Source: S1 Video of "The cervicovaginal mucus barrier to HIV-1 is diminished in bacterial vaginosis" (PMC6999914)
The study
The authors collect undiluted cervicovaginal mucus from women with different vaginal bacteria, add fluorescent HIV-1 particles or nanoparticles, and track their motion to compare the mucus as a barrier.

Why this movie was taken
It is a representative recording of virions in one mucus sample dominated by Lactobacillus crispatus; a companion movie shows a sample with polymicrobial bacteria. The virions are replication-defective HIV-1 (about 120 nm), labelled inside with mCherry-Gag so that the surface is unaltered. They were mixed into 30 µl of fresh mucus sealed under a coverslip. Single panel, greyscale, one fluorescence channel (mCherry); the mucus itself is not labelled, but the paper notes varying contrast and autofluorescence in its videos. Epifluorescence, 100x oil objective, room temperature, 15 frames per second; these are the first 100 frames (about 6–7 s) shown in real time. No clock or scale bar; the paper gives an image resolution of 25 nm/pixel, but whether this is the pixel size of this file is unsure.

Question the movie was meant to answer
How, if at all, do individual HIV-1 virions move in this mucus over a few seconds?

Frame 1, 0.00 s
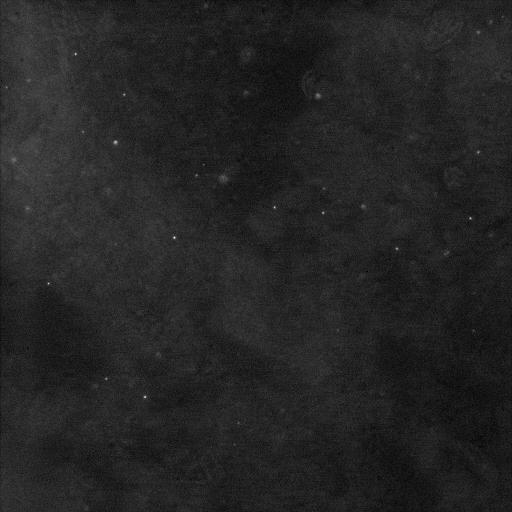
The system is a human mucus barrier loaded with HIV-1. Cervicovaginal mucus is a watery gel of entangled, heavily glycosylated mucins. From other work, its pores average a few hundred nanometres (about 340–380 nm; PMC3126822, PMC4928780), so a 120 nm virion should fit through many of them. Size alone is therefore unlikely to stop it, but adhesion to the mesh could. *Lactobacillus crispatus* ferments glycogen-derived sugars to lactic acid and keeps the mucus acidic. Earlier work found HIV trapped in acidic but not neutralised mucus (cited in PMC4072659); a later study tied trapping to D-lactic acid, abundant with *L. crispatus*, rather than to pH or total lactic acid (reviewed in PMC8665571). The mechanism is unsettled. Thermal motion is the probe: a free virion would wander micrometres within seconds, while a bound one would only jitter in place.

At the start, the virions are dispersed through the gel, mostly as well-separated mCherry-Gag points rather than large clumps. Roughly fifteen to twenty are sharp; blurred spots are probably particles above or below focus, and a few brighter ones could be small aggregates. The uneven haze probably reflects autofluorescence of mucus and perhaps shed epithelial cells, since some patches have straight, distinct edges; the faint rings may be out-of-focus particles or debris. The mesh and bacteria cannot be identified, and one frame cannot separate trapped from diffusing virions.

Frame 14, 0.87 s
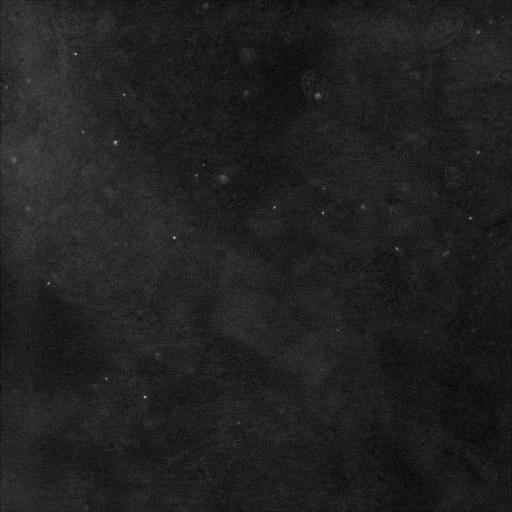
The mucus is holding the virions in place. Every sharp mCherry-Gag point that can be followed keeps its position over 0.87 s, and neighbours keep their spacing. In water, a free 120 nm particle would wander roughly 3–4 µm in this time, a shift that should be obvious here. The gel does not visibly drift either, so flow is not hiding their motion.

The blurred particles also stay put without coming into focus, so the hold appears to act at several depths. This argues against all of them simply being stuck to the coverslip. The size of the shift can be judged from the optics: the sharpest spots must be at least as wide as the diffraction limit for mCherry light, about 0.2 µm, which rules out 25 nm pixels here and suggests roughly 0.1–0.16 µm each. On that scale the virions shift by at most about 50 nm, and the brightest jitter by only 10–20 nm, part of it measurement noise. A virion loose in a typical pore would have about 100 nm of room on each side, so the hold fits adhesion to mucins better than loose caging, although pores barely wider than the virion could do the same. Faint, fast virions could smear during exposure and escape notice, but bright ones should not. Slight flicker, including in one close pair at the right, is too small to count as escape.

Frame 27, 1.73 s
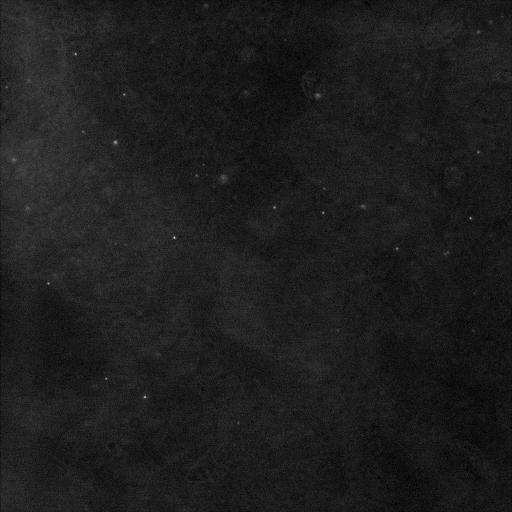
The mucus keeps its grip, with no visible release or hop. The sharp mCherry-Gag virions are still within about a pixel of where they were at 0.87 s, and the blurred ones have not come into focus. Unhindered in water, each would by now have wandered roughly 5 µm from its starting point. Small brightness changes in the faint virions reverse between frames, so they are probably noise or slight movement in depth rather than escape.

A single weak bond would probably let go quickly, so a hold lasting the whole 1.7 s hints at several simultaneous contacts per virion, or bonds that reform before it can diffuse away. Candidates include viral or host-derived surface groups bonding with mucins in acidic mucus, or antibodies tethering virus to mucin, as described in other studies. This movie cannot separate these from tight pores. The close pair also stays together, which fits neighbours held in the same patch of gel or a small aggregate.

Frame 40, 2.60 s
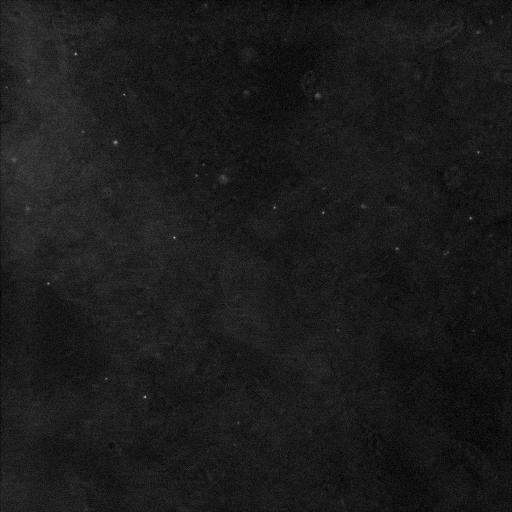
The virions remain held, and the barrier shows no sign of loosening. Sharp mCherry-Gag points in both the hazier and the darker mucus stay within a few tens of nanometres of their 1.73 s positions, so the immobility is not limited to one patch of gel. A free virion would typically have wandered about 6 µm since the start.

If the virions are bound to mucins, they now act as markers of the gel itself: their lack of visible movement suggests that the mesh around them behaves more like an elastic solid than a flowing liquid over these seconds. Very tight caging would look similar.

One faint virion near the centre looks weaker at 2.60 s, but it persists in the neighbouring frames without moving sideways, so this is noise rather than escape. Underneath the flicker, virions and haze have been dimming steadily together, the virions by roughly a fifth since the start. They keep their sharpness, so mCherry bleaching (or a dimming lamp) explains this better than sinking out of focus.

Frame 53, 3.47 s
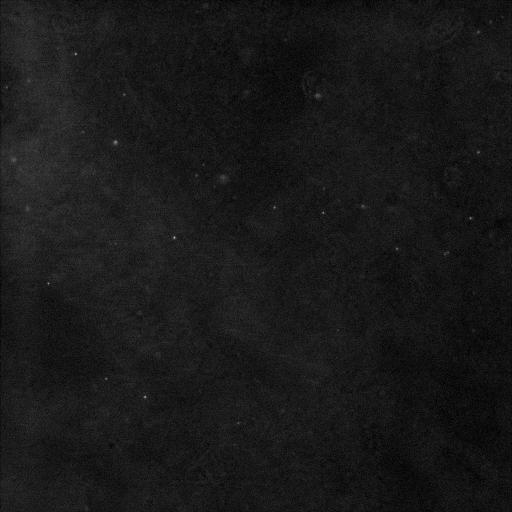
The mucus still holds its virions, with no visible release by 3.47 s. The sharp mCherry-Gag points remain where they were at 2.60 s, and the close pair stays together. A free virion would by now have wandered roughly 7 µm. The net displacement since the start is at most about 50 nm for any trackable virion, so slow creep is not adding up either, and effective diffusion is at least ten thousand times slower than in water.

If that hold lasted, diffusion across a mucus layer tens of micrometres thick would take weeks rather than the few minutes modelled for mobile virus (PMC4488843). Other work suggests this mucus is shed and renewed within hours, so the gel could carry virus away before it reached the epithelium. Rare hops over longer times could still shorten the journey, and a few seconds cannot exclude them.

One very faint point in the hazy mucus at the left looks clearer in this frame and stays put. It has been there since the start at an almost steady strength, so this is frame-to-frame noise, not a particle arriving.

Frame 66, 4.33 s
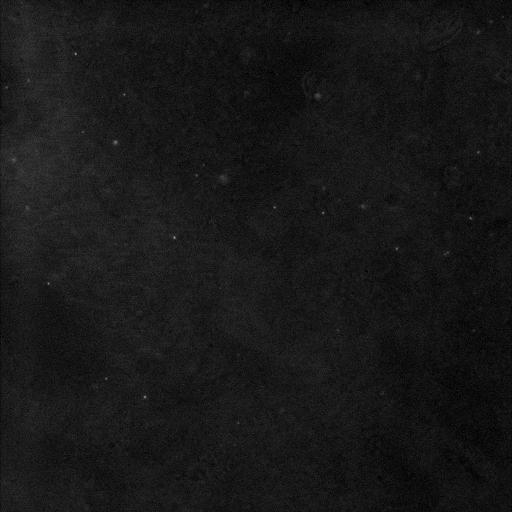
The mucus holds its virions through 4.33 s, with no visible release, hop or drift. Sharp mCherry-Gag points remain at their 3.47 s positions, and the close pair is still together, whereas a free virion would typically have wandered about 8 µm since the start.

The hold also looks uniform: no trackable virion stands out as a mobile exception, and no moving point can be followed between the fixed ones. That matters because infection may need only a few virions to get through, so a small mobile minority could count for more than the average. With fewer than thirty trackable virions here, though, a mobile fraction of roughly 10% could be missed by chance, and faint, fast particles that quickly leave focus are the hardest to catch.

The virions have now lost about a third of their starting brightness, together with the haze and without blurring, which points to bleaching or a dimming lamp rather than escape. One very faint spot in the hazy mucus looks weaker in this frame, but it is still present in the frames around it.

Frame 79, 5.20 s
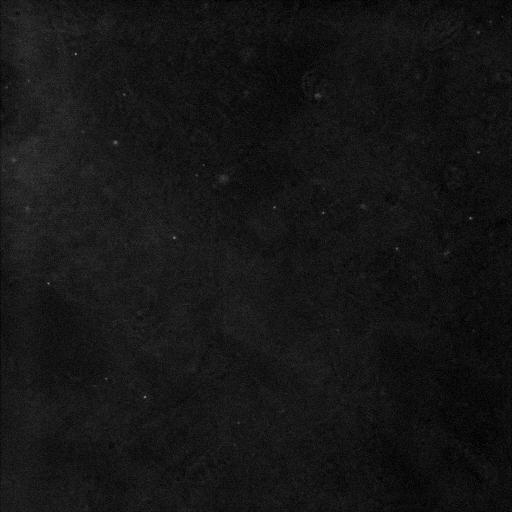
The mucus still holds its virions, with no visible release, hop or drift by 5.20 s. Sharp mCherry-Gag points stay at their 4.33 s positions, while free virions would typically have wandered about 9 µm since the start.

Nothing visibly stirs the gel either. *L. crispatus* is non-motile, so these bacteria would not be expected to push mucus or virus around as swimming microbes might, leaving thermal motion as the main force testing the hold.

The tiny jitter argues against loose cages, but it cannot tell adhesion from pores that barely fit a virion. A similarly sized particle with a non-adhesive coating could: if it diffused through the same mucus, the pores would be wide enough and adhesion the likelier cause.

The close pair is harder to resolve in this one frame, but averaging over neighbouring frames still shows two points at an unchanged spacing of about 0.4–0.5 µm. The blur between them is noise, not merging. Other virions are fainter mainly because all are dimming steadily, and none moves sideways.

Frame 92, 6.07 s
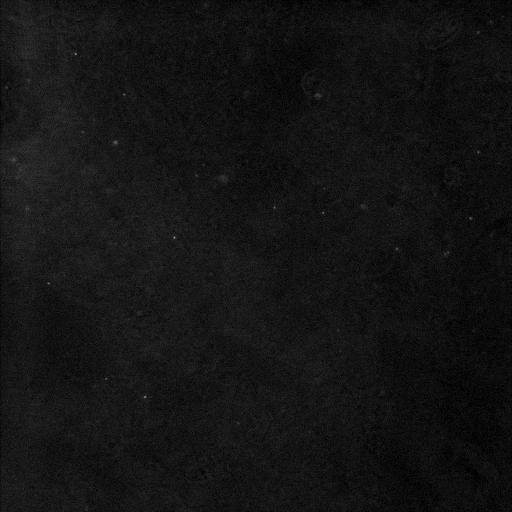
The mucus still holds its virions at 6.07 s, with no visible release, hop or drift. Sharp mCherry-Gag points stay at their 5.20 s positions, while a free virion would typically have wandered about 10 µm since the start.

The close pair is again distinguishable as two points in the same place, with the spacing it has kept throughout, so its poor resolution at 5.20 s was noise. A faint virion in the hazy mucus also looks clearer in this frame without moving sideways, while its average over neighbouring frames hardly changes, so flicker alone does not signal escape or return.

Over these six seconds, then, the trackable virions are effectively immobilised, whether by adhesion or very tight pores. The hold might be weaker in the body: semen is known to neutralise vaginal acid, and HIV was found to diffuse readily in pH-neutralised mucus (cited in PMC4072659), so acid-dependent bonds could loosen; bonds also generally break faster at body temperature. This sealed, room-temperature sample tests neither.

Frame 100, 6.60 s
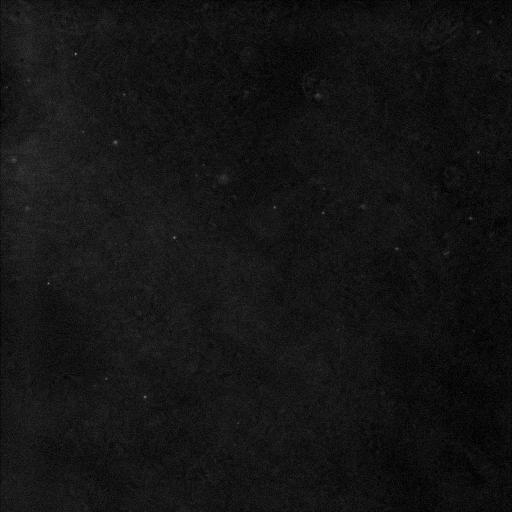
The mucus keeps the virions immobilised to the end of the clip. Sharp mCherry-Gag points stay at their 6.07 s positions, from the hazy mucus to the darker regions, with no visible release, hop or drift. The close pair also stays in place.

Measured against the first frame, no trackable virion has moved more than about 60 nm, half its own diameter, and most have shifted under 20 nm, close to the measurement error. Their spread of positions does not grow with time, which is the signature of particles held in place rather than slowly diffusing. Over the clip the virions have lost a little under half their brightness, in step with the haze and without blurring appreciably. Bleaching, or a dimming lamp, therefore fits better than virions leaving focus.

For this *L. crispatus*-dominated sample, individual virions at most jitter in place over these seconds. The lactic-acid-dependent bonds proposed in other work remain a plausible cause, but one sample without pH or lactate measurements cannot show that the bacteria are responsible.

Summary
Mucin polymers form a watery mesh around the HIV-1 virions. In other work its pores are often wide enough for a 120 nm particle (about 340–380 nm on average; PMC3126822, PMC4928780), so a virion with no affinity for mucins should diffuse. Here the gel holds them. From 0.00 s through 1.73, 3.47 and 5.20 s to 6.60 s, about 28 trackable mCherry-Gag points stay within roughly 60 nm of where they began, whereas free virions in water would typically wander about 10 µm. This scale comes from the optical width of the sharpest virions, which is incompatible with 25 nm pixels in this file. Their mean squared displacement does not grow with time, so slow creep is excluded beyond that distance. Diffusion is slowed at least ten-thousandfold.

The gel itself neither drifts nor flows. Haze and virions fade together by a little under half, without appreciable blurring or release, probably from bleaching. Multiple bonds to mucins, perhaps favoured by lactic acid or bridged by antibodies, could explain the hold. The brightest virions jitter by only 10–20 nm, noise included, which argues against loose cages of typical pore size; only pores barely wider than a virion would look the same.

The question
Individual virions in this mucus do not travel visibly over 6.6 s; at most they jitter in place. No trackable virion hops, drifts or escapes, in hazier or darker mucus. The movie answers this clearly for the sharp virions: the 0.00 and 6.60 s frames show it most directly, and those at 1.73, 3.47 and 5.20 s support it. The companion polymicrobial sample shows what mobility looks like at this frame rate: many virions move by about two of their own image-pixels per frame, and their spread grows steadily with time. The same search finds no such moving virions here. It answers only partly for the whole population, because faint and very fast particles could be missed, as could a small mobile minority. It does not show whether adhesion or tight pores hold them, or whether *L. crispatus* causes it, and it cannot speak for body temperature or longer times.

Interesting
1. The haze dims between 0.00 and 6.60 s but its fine pattern stays in place, and some patches have straight edges. Small free fluorophores should mix over several micrometres, so some may be bound to mucins or lie within shed epithelial cells, which are common in this mucus (PMC4928780). Confidence is high for fading, moderate for a fixed source and low for which one. Photobleaching a spot in virus-free mucus and watching for recovery, with a membrane stain, would test it.

2. A bright, slightly blurred particle sits at the edge of a ring-like outline in the upper field throughout. The ring is only about 3–4 µm across, too small for a whole shed epithelial cell, so the particle could be virus attached to debris or a microbe. Confidence is low, because the ring may be optical. A focus series with membrane and DNA stains would test it.

3. The close pair keeps a spacing of about 0.4–0.5 µm in every averaged view. That is too wide for a direct antibody cross-link between two 120 nm virions, so they may be caught on one mucin bundle or be neighbours by chance. Confidence is low. Comparing pair frequency and spacing with random placement would help.

